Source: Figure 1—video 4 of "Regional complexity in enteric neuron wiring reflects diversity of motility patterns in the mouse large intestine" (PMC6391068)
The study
The authors compare the nerve circuits of the proximal and distal mouse colon. They stimulate one spot in the myenteric plexus, the nerve network in the gut wall, and use calcium imaging to record which neurons respond and where they lie.

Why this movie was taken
It shows the second of two stimulations of a distal colon preparation; control pairs were given 10 min apart in plain Krebs solution. The tissue is circular muscle with myenteric plexus from an adult Wnt1-Cre;R26R-GCaMP3 mouse, at room temperature with nifedipine to prevent spontaneous contraction. GCaMP3 (greyscale, brighter when calcium rises) is expressed in neural crest-derived cells, including enteric neurons and glia. A 50 µm tungsten electrode on a fibre tract between ganglia, near the field centre, delivers one train (300 µs pulses, 30 V, 20 Hz, 2 s); its time in the movie is not stated. Single panel, 5x objective, 2 frames per second, printed clock 0.5 to 60 s. Scale bar 200 µm.

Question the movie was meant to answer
Does GCaMP3 fluorescence change around the stimulation, and if so when, where and in which cells?

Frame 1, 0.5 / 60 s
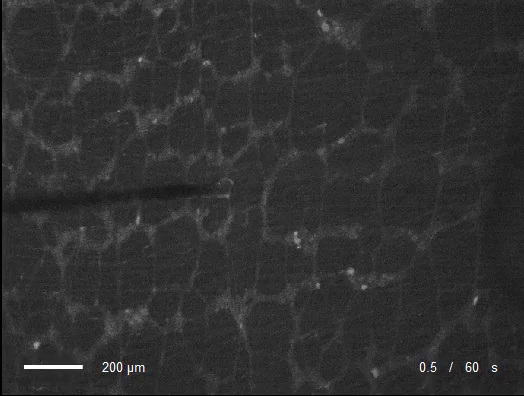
The myenteric plexus is the nerve network that drives colonic motility: neurons and glia cluster in ganglia, and bundles of axons, the internodal strands, link these into a mesh on the circular muscle. Sensory neurons, interneurons and motor neurons lie mixed in the ganglia; in other work, ascending excitatory and descending inhibitory pathways organise contraction and relaxation. Here the electrode tip rests on a strand between ganglia near the centre. A 20 Hz train should fire axons running through that strand, in both directions, and calcium should then rise in neurons that own those axons (antidromic) or receive synapses from them. Mapping responders therefore reveals how far and in which direction the wiring extends. Nifedipine blocks L-type channels, keeping the muscle still, while neuronal calcium can still enter through other channels.

The network now looks close to rest. GCaMP3 is dim throughout, outlining ganglia and strands, with no brightening centred on the electrode. A few scattered cell bodies stand out, several in ganglia beyond the tip; they could be spontaneously active, high-expressing or calcium-loaded by dissection damage, and one frame cannot distinguish these. At this magnification the diffuse ganglionic signal probably combines neurons, glia and neuropil. It serves as the baseline, assuming the train has not yet been delivered.

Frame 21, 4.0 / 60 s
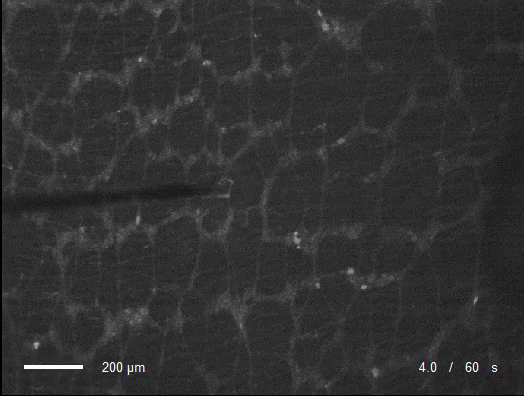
The plexus stays at rest through these 3.5 s: GCaMP3 holds its baseline level in ganglia and strands, and no cell near the electrode or farther away brightens beyond frame-to-frame flicker. A 2 s train at 20 Hz would be expected to raise calcium in directly driven axons and cell bodies within a frame or two, so it has probably not been delivered yet.

The scattered bright cells keep the same brightness throughout. That weakens the idea that they are firing in isolated bursts, because GCaMP3 signals usually fall back within seconds of a burst; sustained high calcium, perhaps from damage, or simply strong expression fits better, though steady firing remains possible. The ganglia also hold their positions, as expected with nifedipine keeping the muscle quiet, so later brightening can be compared cell by cell. If the first stimulation left any slow after-effect, it is not evident as ongoing calcium activity here.

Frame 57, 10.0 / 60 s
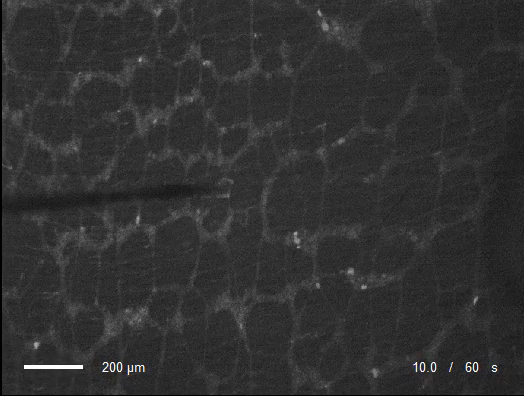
The plexus remains at rest through 10 s: ganglia, internodal strands and the strand at the electrode tip keep their baseline GCaMP3 level, and no cell body rises beyond flicker. A stimulus that had recruited neurons should have shown by now, so the train has most likely still not been delivered.

The quiet itself is informative. Ten seconds with no visible transient suggests that few neurons here fire in spontaneous bursts strong enough to detect, probably because the cool, nifedipine-treated tissue gives mechanosensitive neurons little movement to respond to. Single action potentials could still go unseen, since GCaMP3 is not very sensitive and a 5x objective blurs cells together. The scattered bright cells remain unchanged, which further favours high expression or lasting calcium load over bursting. The steady fluorescence also argues against appreciable bleaching so far, leaving a flat baseline for judging a response.

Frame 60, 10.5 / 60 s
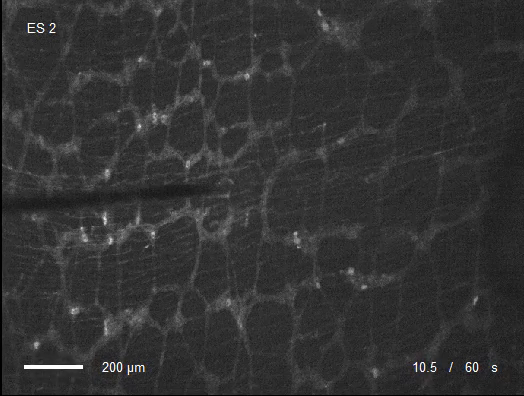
The electrical train has begun, as the "ES 2" label indicates, and the plexus responds within a single 0.5 s frame. Action potentials in the stimulated axons are probably opening calcium channels not blocked by nifedipine. Fine, parallel fibres between ganglia now stand out on both sides of the tip, as expected if calcium rises in axons; many are probably motor axons running along the circular muscle. Internodal strands also brighten.

About a dozen cell bodies light up, some roughly 600 µm from the tip. Their abruptness and compact shape suggest neurons, since glial calcium responses in other work usually lag by seconds. Most lie on the electrode-shaft side, whereas few new cell bodies appear on the opposite side despite its brightened fibres. The driven axons may therefore belong mainly to neurons on one side. Such speed fits antidromic firing, but fast nicotinic transmission would also fit within one frame. Most of the previously bright cells beyond the tip barely change, so they are not obvious responders.

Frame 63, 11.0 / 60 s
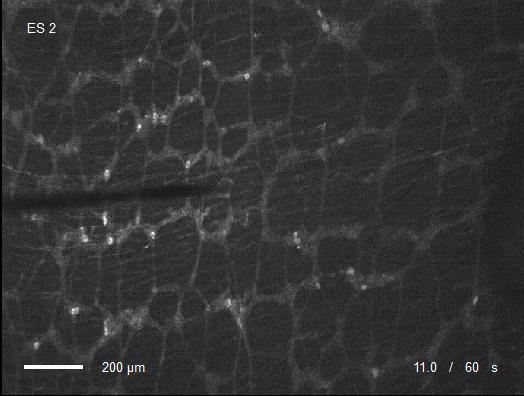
The driven neurons keep accumulating calcium while the 2 s train is probably still running. Cell bodies that lit up in the last frame, especially those beside the electrode shaft, gain further GCaMP3 signal. Several now show a bright rim around a darker centre, as expected of cytoplasmic GCaMP3 largely excluded from the nucleus, which supports reading them as cell bodies. Fine fibres stay visible but do not clearly brighten further. Thin axons, with much membrane for their volume, probably load quickly, while larger cell bodies sum calcium over successive spikes.

Recruitment also widens. A cell in a ganglion well back along the shaft roughly doubles its signal, a neuron in the ganglion level with the tip nearly does, and about half a dozen fainter cells cross the detection threshold, several of them beside that second neuron. These could be synaptically driven, but weaker antidromic firing building up over successive pulses fits equally well. Beyond the tip only one faint cell, roughly 670 µm away, begins to rise, so the asymmetry persists. No slower, spreading ganglionic rise suggestive of glia is evident.

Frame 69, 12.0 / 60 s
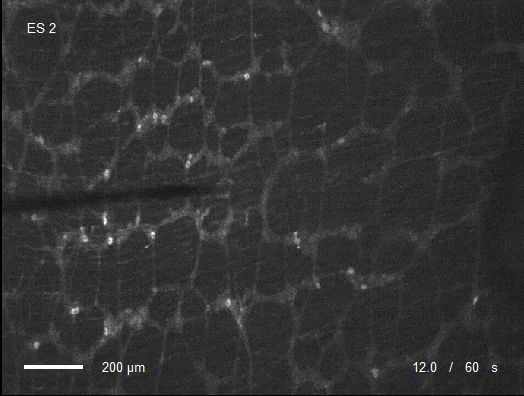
The axons are already losing calcium signal while the cell bodies hold theirs. The fine parallel fibres lose about a third of their rise over this second and several strands around the tip fade too, though the 2 s train should be ending only about now. Thin axons, with their large membrane relative to volume, probably clear calcium quickly; spike failure at 20 Hz or calcium-channel inactivation could also cut entry. If the train stopped earlier than its timing suggests, simple clearance would suffice. Cell bodies beside the shaft stay bright with dark nuclei, as larger volumes and slow GCaMP3 decay would predict.

Recruitment has not quite finished: next to an already active neuron near the shaft, a second cell body emerges faintly and then becomes distinct, over a second after onset. That lag makes summed synaptic input more plausible for this cell, but slow calcium build-up from antidromic spikes remains possible. Beyond the tip, a second weak cell rises gradually, like the first about 670 µm away, so that side is not wholly silent. Such slow, small rises could be weakly driven neurons or early glia. No glia-like rise spreads through the ganglia.

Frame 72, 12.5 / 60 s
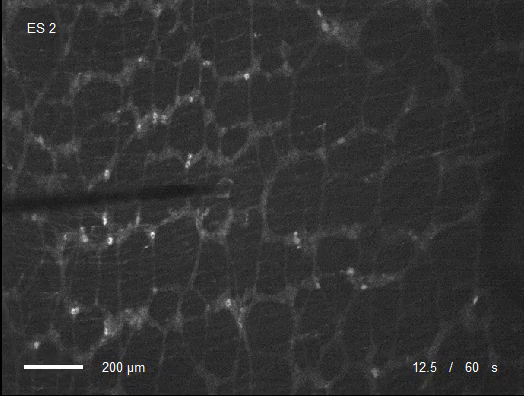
The response is tipping from build-up into recovery, about 2 s after onset, when the train should be ending. The fine parallel fibres lose more GCaMP3 signal, and several cell bodies now begin to follow, most clearly a cluster in the ganglion beyond the shaft-side strand, whose members dim. As spike-driven entry falls away, pumps and exchangers probably bring cytosolic calcium down, first in axons and then in the bulkier cell bodies. The stimulus label is still shown, so entry may not yet have stopped completely.

The decline is uneven: neurons beside the shaft stay bright with dark nuclei, perhaps because they carried more calcium, buffer it differently or are still firing, and the late-recruited neuron across the shaft is only now reaching its peak. I see no newly recruited neuron, and the side beyond the tip still offers only two weak, gradual risers. Ganglia show no delayed, spreading rise, so two seconds of stimulation has produced no detectable glial wave, although slower glial responses could still follow.

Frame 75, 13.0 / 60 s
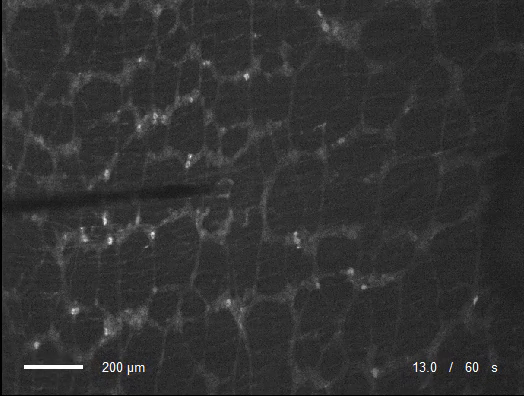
The stimulus has ended, as the loss of the "ES 2" label indicates, and the plexus moves from driven firing into calcium clearance. The fine parallel fibres lose more GCaMP3 signal on both sides of the tip, and the internodal strands dim slightly. With spike-driven entry over, plasma-membrane pumps and sodium–calcium exchange probably dominate in these thin axons, and the absence of any rebound in the fibres argues against widespread after-firing.

Cell bodies lag behind, losing on average a little under a tenth of their peak in this half second. Even the ring-shaped neurons beside the shaft fall by about that much; the late-recruited neuron across the shaft is the exception and still holds its peak. Half a second is short compared with GCaMP3 decay, so this persistence need not mean continued spiking; release from internal stores could also contribute.

One small spot across the shaft, roughly 420 µm from the tip, flashed at onset and faded, and now brightens again while its neighbouring neuron dims. One frame is too little to name it, but it could be a first after-effect of the train: synaptically driven refiring in a small cell, or a glial cell answering the axons around it.

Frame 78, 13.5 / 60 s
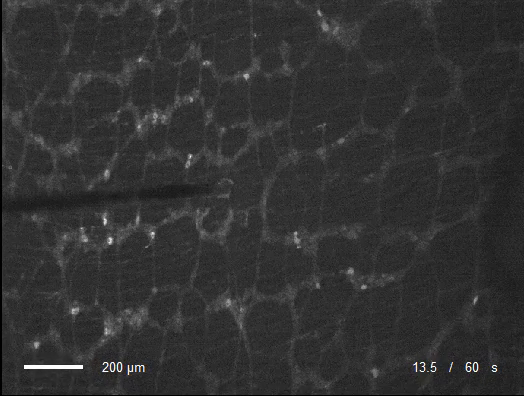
The plexus continues to clear calcium, about half a second after the stimulus label disappeared. The fine parallel fibres lose a little more GCaMP3 signal and are sinking into the background, and nearly all cell bodies dim together, including those across the shaft. The neurons beside the shaft keep bright rims around dark nuclei. This ordering, thin axons before cell bodies, still fits extrusion from compartments of different size together with slow indicator decay, without requiring further spikes.

A few small spots run against this fall. The one across the shaft holds its renewed rise, and another, in the ganglion farther from the shaft, has brightened beside a fading neuron. Both are weak beside the driven neurons, about a quarter of their peak. In other work the same kind of train on a colonic interganglionic strand evokes immediate neuronal signals and delayed ones in glia (PMC3801083), so glia are a fair candidate; late synaptic firing in small neurons remains possible. The rises stay confined to single sites and do not spread.

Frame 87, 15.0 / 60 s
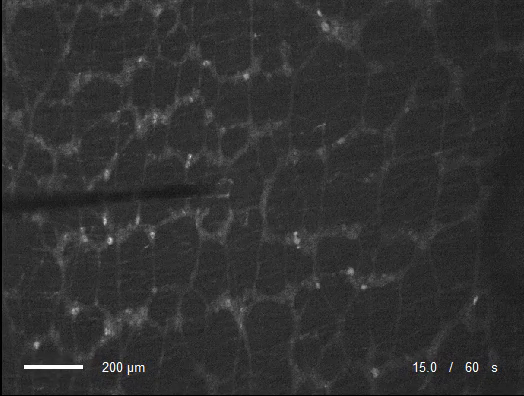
Calcium clearance now dominates in the driven cell bodies, about 2 s after the train ended. The ring-shaped neurons beside the shaft dim together with the pair across it and several responders in more distant ganglia, and on average they are down to about half their peak. This smooth, shared fall fits pumps and exchangers lowering cytosolic calcium after firing has stopped, with slow GCaMP3 unbinding stretching the decay. It weakens the idea that these neurons were still firing strongly, though sparse spikes could be missed. The fine parallel fibres have mostly sunk close to background.

Smaller sites show a second phase. The spot across the shaft reaches a second maximum, about as high as its first, and a spot in the strand beside the shaft near the tip, which had flashed with the axons and faded, abruptly brightens again. A third rises weakly beyond the tip. The first, fast flash at these sites probably includes axons crossing them; the delayed rise fits glia sensing released transmitter or ATP, though slowly excited neurons could do the same. The bright cells beyond the tip stay steady.

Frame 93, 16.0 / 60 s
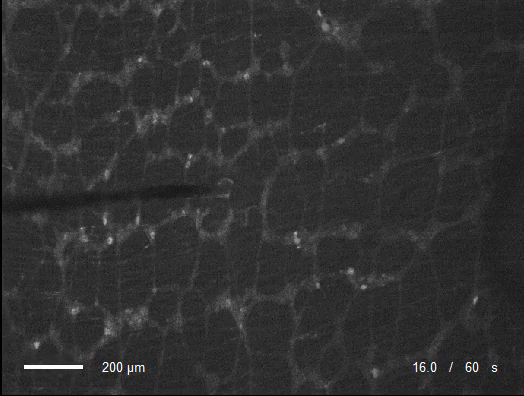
The driven neurons continue to clear calcium, now about 3 s after the train ended, but the step over this second is small. The ring-shaped neurons beside the shaft and the pair across it dim only slightly, and their cell bodies remain brighter than the surrounding ganglia. Extrusion and slow GCaMP3 unbinding could together produce such a tail. Low-rate firing, or calcium released by mitochondria that took it up during the train, could also prolong it, and the fluorescence cannot separate these.

The delayed responses stay local. The spot in the strand near the tip keeps its renewed brightness, a cell in a ganglion across the shaft and a weaker one beyond the tip hold slow rises, and the first spot across the shaft is already fading. Each site follows its own timing, as loosely linked glia might, rather than firing together as a synaptically coupled group would; independent late firing in a few neurons is not excluded. The fine parallel fibres stay near background, so no volley of axonal firing accompanies these rises, and the ganglia show no diffuse, spreading one.

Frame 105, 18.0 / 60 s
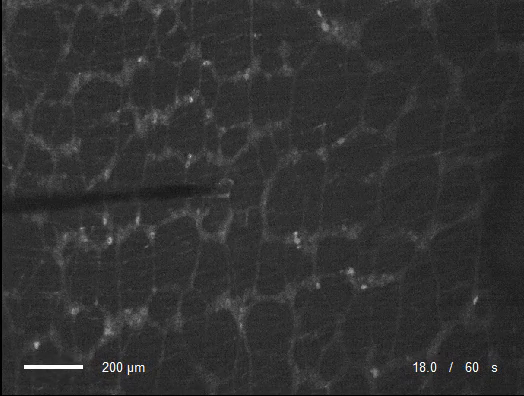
The driven neurons keep returning toward rest, now about 5 s after the train ended, with over half of their calcium signal already gone. The neurons beside the shaft dim further over these 2 s, as do the pair across it and the cell in the strand farther back. The fall is gradual, with no step or rebound. Several of these cells still stand above their ganglia, so recovery is incomplete. At room temperature, pumps and exchangers work slowly, which probably lengthens this tail alongside the mitochondrial release or sparse firing considered before.

Other cells are activated again. A small cell in a ganglion across the shaft, which had responded during the train and then lost most of its signal, climbs back to its first peak, and a spot in the strand loop near the tip rises too, while the earlier one beside the shaft fades. Delayed rises are therefore appearing in one place as they end in another. Delays of several seconds after the train suit glia answering neuronal release, or slow synaptic excitation refiring single neurons. Internodal strands show no lasting rise, so nothing spreads along the plexus as a wave.

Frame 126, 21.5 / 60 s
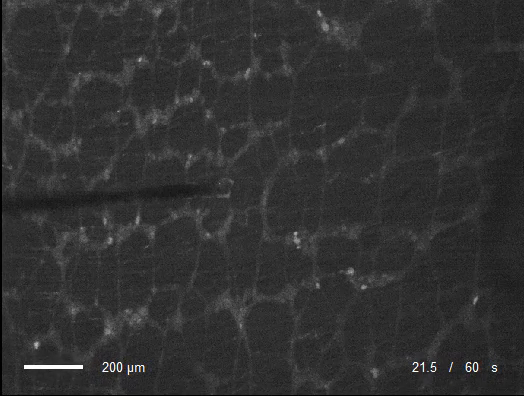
The driven neurons keep only about a quarter of their peak calcium signal by 9 s after the train ended, and several now barely stand out from their ganglia. The pair across the shaft and the responder in the strand farther back dim gradually, while the ring-shaped neuron beside the shaft loses contrast between its bright rim and dark nucleus but retains more than a third of its peak. As cytosolic calcium nears rest, extrusion probably slows along with its driving load, which would explain the shallow tail.

Two delayed responses now stand out. A small cell in the strand loop close to the tip brightens steeply within about a second, and a cell touching one of the original responders in a distant ganglion across the shaft reaches its own peak while that neuron fades. The loop cell is about 14 µm wide at half height, against about 19 µm for the driven neurons. Small size, a long delay and a rise separate from the neurons' fall fit glia, which in other work respond late and are smaller than neurons (PMC5816811). A small neuron excited slowly would look similar. Ganglia show no spreading rise.

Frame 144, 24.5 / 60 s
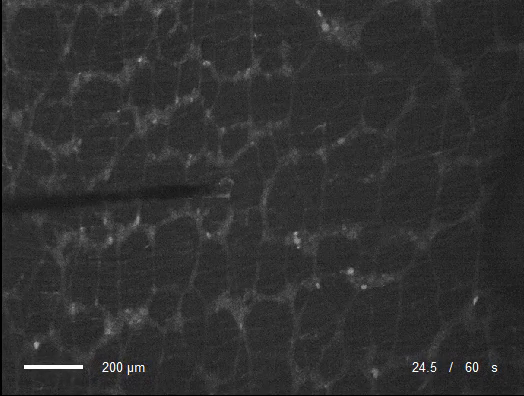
A second, delayed phase of calcium responses is at its clearest about 10 to 12 s after the train ended. The small cell in the strand loop near the tip peaks and starts to fall, two spots in the ganglion beside the shaft brighten within about a second of each other, a cell overlapping a former responder farther off climbs back as high as its fast response, and a faint one appears roughly level with the tip. They are scattered, last a few seconds each and rise while the originally driven neurons fall, so they are not the tail of the first response.

Glia are the likeliest source. After the same kind of train, colonic glia in other work give a secondary, bell-shaped calcium rise, whereas neurons rise at once and decay (PMC3801083). Slow synaptic excitation could instead make a few neurons refire, and without a glial marker the movie cannot decide. The responses are single cells, not a wave running from ganglion to ganglion.

The original responders drift down from about a quarter to a sixth of their peak. The bright cells beyond the tip hold their level.

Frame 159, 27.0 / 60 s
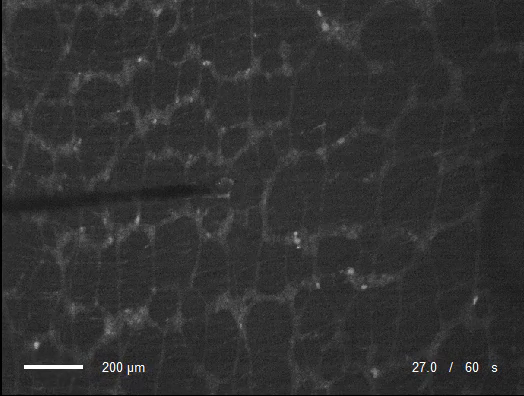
The delayed responses are subsiding about 14 s after the train ended. The small cell in the strand loop near the tip, the spots in the shaft-side ganglion and the one overlapping a former responder all lose much of their GCaMP3 signal, so each transient lasts only several seconds. Release from internal stores followed by reuptake would give such a rounded rise and fall in glia; a short burst of slow synaptic firing followed by extrusion could give one in a neuron.

The sequence is not quite over. One site well back along the shaft, next to the electrode, begins to rise only now, and a small cell in a ganglion across the shaft holds a slow, weak elevation. The spread of delays, from about one second to more than ten, argues against a single synchronous volley.

The originally driven neurons still clear calcium, but slowly, falling to about a seventh of their peak; the ring-shaped neuron beside the shaft is the slowest at a quarter. Beyond the tip, the bright cells keep their level while strands vary without a lasting trend, again favouring strong expression or lasting calcium load over evoked activity.

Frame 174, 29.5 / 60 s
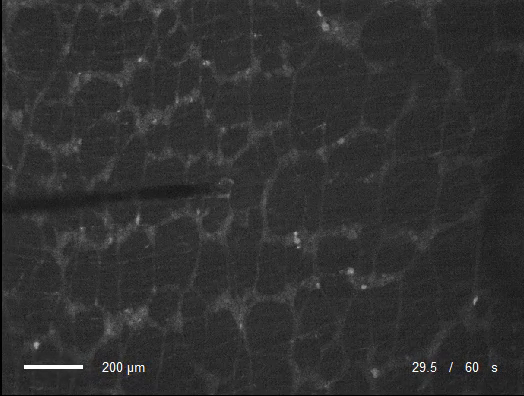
The delayed phase reaches its last new events about 17 s after the train ended. The site well back along the shaft peaks near 28 s and falls, and another cell in a ganglion across the shaft brightens abruptly at about 29 s although it gave no response during the train. The cell in the strand loop sinks toward its resting level. A cell silent under direct drive but active so late is hard to explain by antidromic firing; a glial cell, slow synaptic excitation, or a spontaneous event are all possible, the last less likely because no such event occurred in the 10 s before the train.

This bears on slower signalling. In other work, trains at 20 Hz on such strands evoke slow as well as fast synaptic excitation (PMC5816811), and glia respond secondarily to neuronal activity (PMC3801083). Either could supply these late transients.

The originally driven neurons keep drifting down and average about a tenth of their peak, with the slowest, beside the shaft, still at a fifth. None of them fires strongly again, and no rise spreads through the ganglia.

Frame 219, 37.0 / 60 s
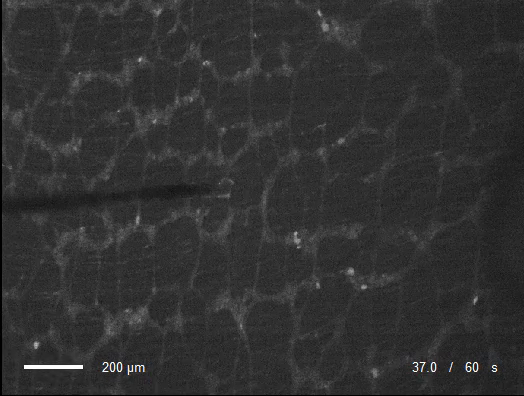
The plexus settles to rest from about 17 to 24 s after the train ended. The former responders lose nearly all of what remained of their GCaMP3 signal, from about a tenth of peak to a few per cent; the slowest, the ring-shaped neuron beside the shaft and one in a more distant ganglion, still keep about a tenth. Such long tails suggest slow extrusion or mitochondrial release at room temperature after a heavy load. The compact bright cell just beside the shaft, which barely responded to the train, holds its level, so its brightness is resting expression or a stable calcium load.

The last delayed transients fade and almost no new ones begin, so the phase of late single-cell responses was confined to roughly the first 17 s after the train. One small cell in a ganglion back along the shaft stays raised throughout, far longer than the others. No original responder fires strongly again and no wave spreads. The ganglia keep their positions to well under a cell's width, so the stimulated motor pathways have produced no visible muscle movement here, as expected with nifedipine blocking the L-type channels that muscle contraction needs.

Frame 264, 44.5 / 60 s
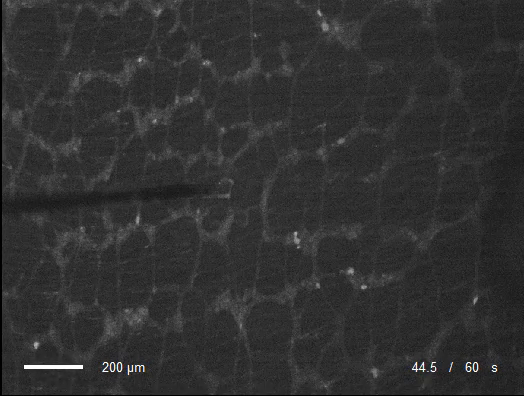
The plexus is essentially at rest from about 24 to 32 s after the train ended. The last traces of the driven response leave the slowest neurons beside the shaft and in the more distant ganglion, and no original responder, strand or ganglion brightens beyond flicker. The bright cells beyond the tip are equally steady. Isolated bursts cannot explain a level held this long, which leaves strong expression or a lasting calcium load, possibly from damage. The small cell back along the shaft that stayed raised for half a minute now begins to fall, which looks more like slow store-driven calcium, perhaps in a glial cell, than like repeated spiking.

The steadiness also says something about recovery: neurons that took up a large calcium load now approach a stable level, so the train probably did not injure them enough to leave calcium drifting upward. Visible calcium recovery within tens of seconds makes a 10 min gap between paired stimulations look ample for calcium itself, although slower changes in receptors or transmitter stores would not show in this signal.

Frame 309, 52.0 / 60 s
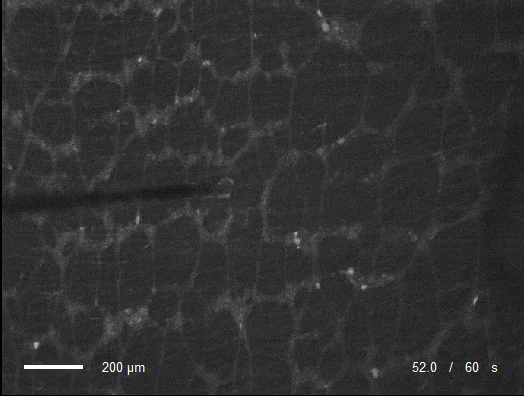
The plexus stays at rest from about 32 to 39 s after the train ended. The former responders hold their resting GCaMP3 level, the bright cells beyond the tip are steady, and the far-side strands only sharpen and soften within flicker. The small cell back along the shaft finishes its slow return. Another small cell, in a ganglion across the shaft, shows a weak second hump over many seconds; it may be an isolated slow calcium oscillation, and its link to the train is uncertain this late. Neither strong neuronal firing nor a spreading wave appears.

This long quiet also bears on network rhythms. In other work on intact mouse colon, many myenteric neurons fire together during motor complexes (PMC4639702). No such coordinated firing is visible here, so the local train did not trigger a detectable one. Cooling, dissection and loss of muscle movement probably make such activity less likely, and one minute is too short to say whether the circuit could still generate it.

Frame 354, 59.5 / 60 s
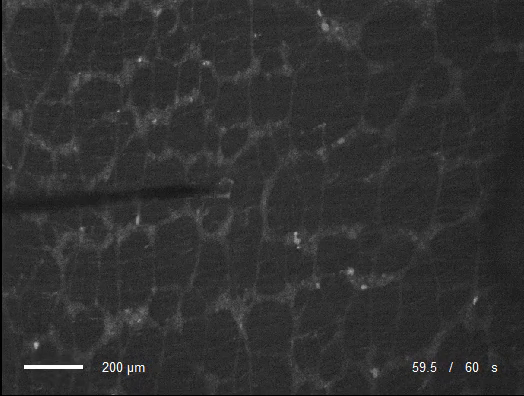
The plexus ends the recording at rest, about 47 s after the train ended: the former responders, the bright cells beyond the tip and the surrounding ganglia hold their GCaMP3 level, and no wave has spread through them.

Over the whole minute the circuit answered in two phases. Axons and a limited set of cell bodies, most on the shaft side, gained calcium within half a second; axons cleared within seconds, cell bodies halved in about 3 s and took some 20 s or more to finish. Then, from about 1 to 17 s after the train, roughly twenty small sites gave separate, delayed transients. The first phase suits direct or fast synaptic excitation, the second glia or slow synaptic excitation; a nicotinic blocker and a glial marker would be needed to separate them.

The asymmetry could mean directionally biased wiring, but ganglia are denser and brighter on the shaft side, and in the paired recording of the first train in this field several cell bodies beyond the tip did respond. If the fine fibres follow circular muscle, this axis is probably circumferential; across it, responders lie on both sides of the electrode. Without a marked oral end, I cannot call any bias ascending or descending.

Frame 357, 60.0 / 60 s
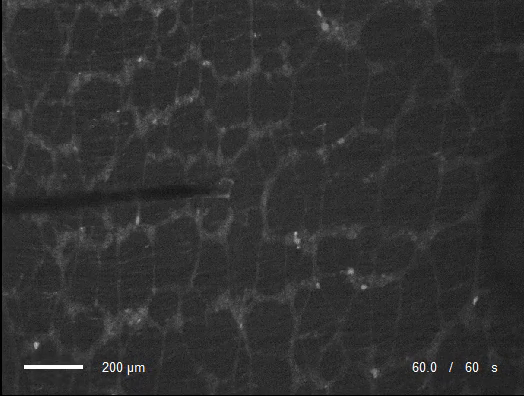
The plexus does not visibly change over this last half second. Former responders and ganglia keep their resting GCaMP3 level, and the small differences in how sharply strands beyond the tip stand out are no larger than flicker. The recording therefore closes on a quiet network, with both the fast response and the delayed single-cell transients long finished, about 47 s after the train ended.

The bright cells beyond the tip are also unchanged, which calls for one qualification to reading them as non-responders. If a lasting calcium load keeps their GCaMP3 close to saturation, they could have fired during the train with little further brightening. Strong expression alone would not hide a response in this way. The shaft-side bias of this response rests mainly on the dim neurons beyond the tip, of which only two gave weak, gradual rises, though cells with weak expression or few spikes there could have been missed.

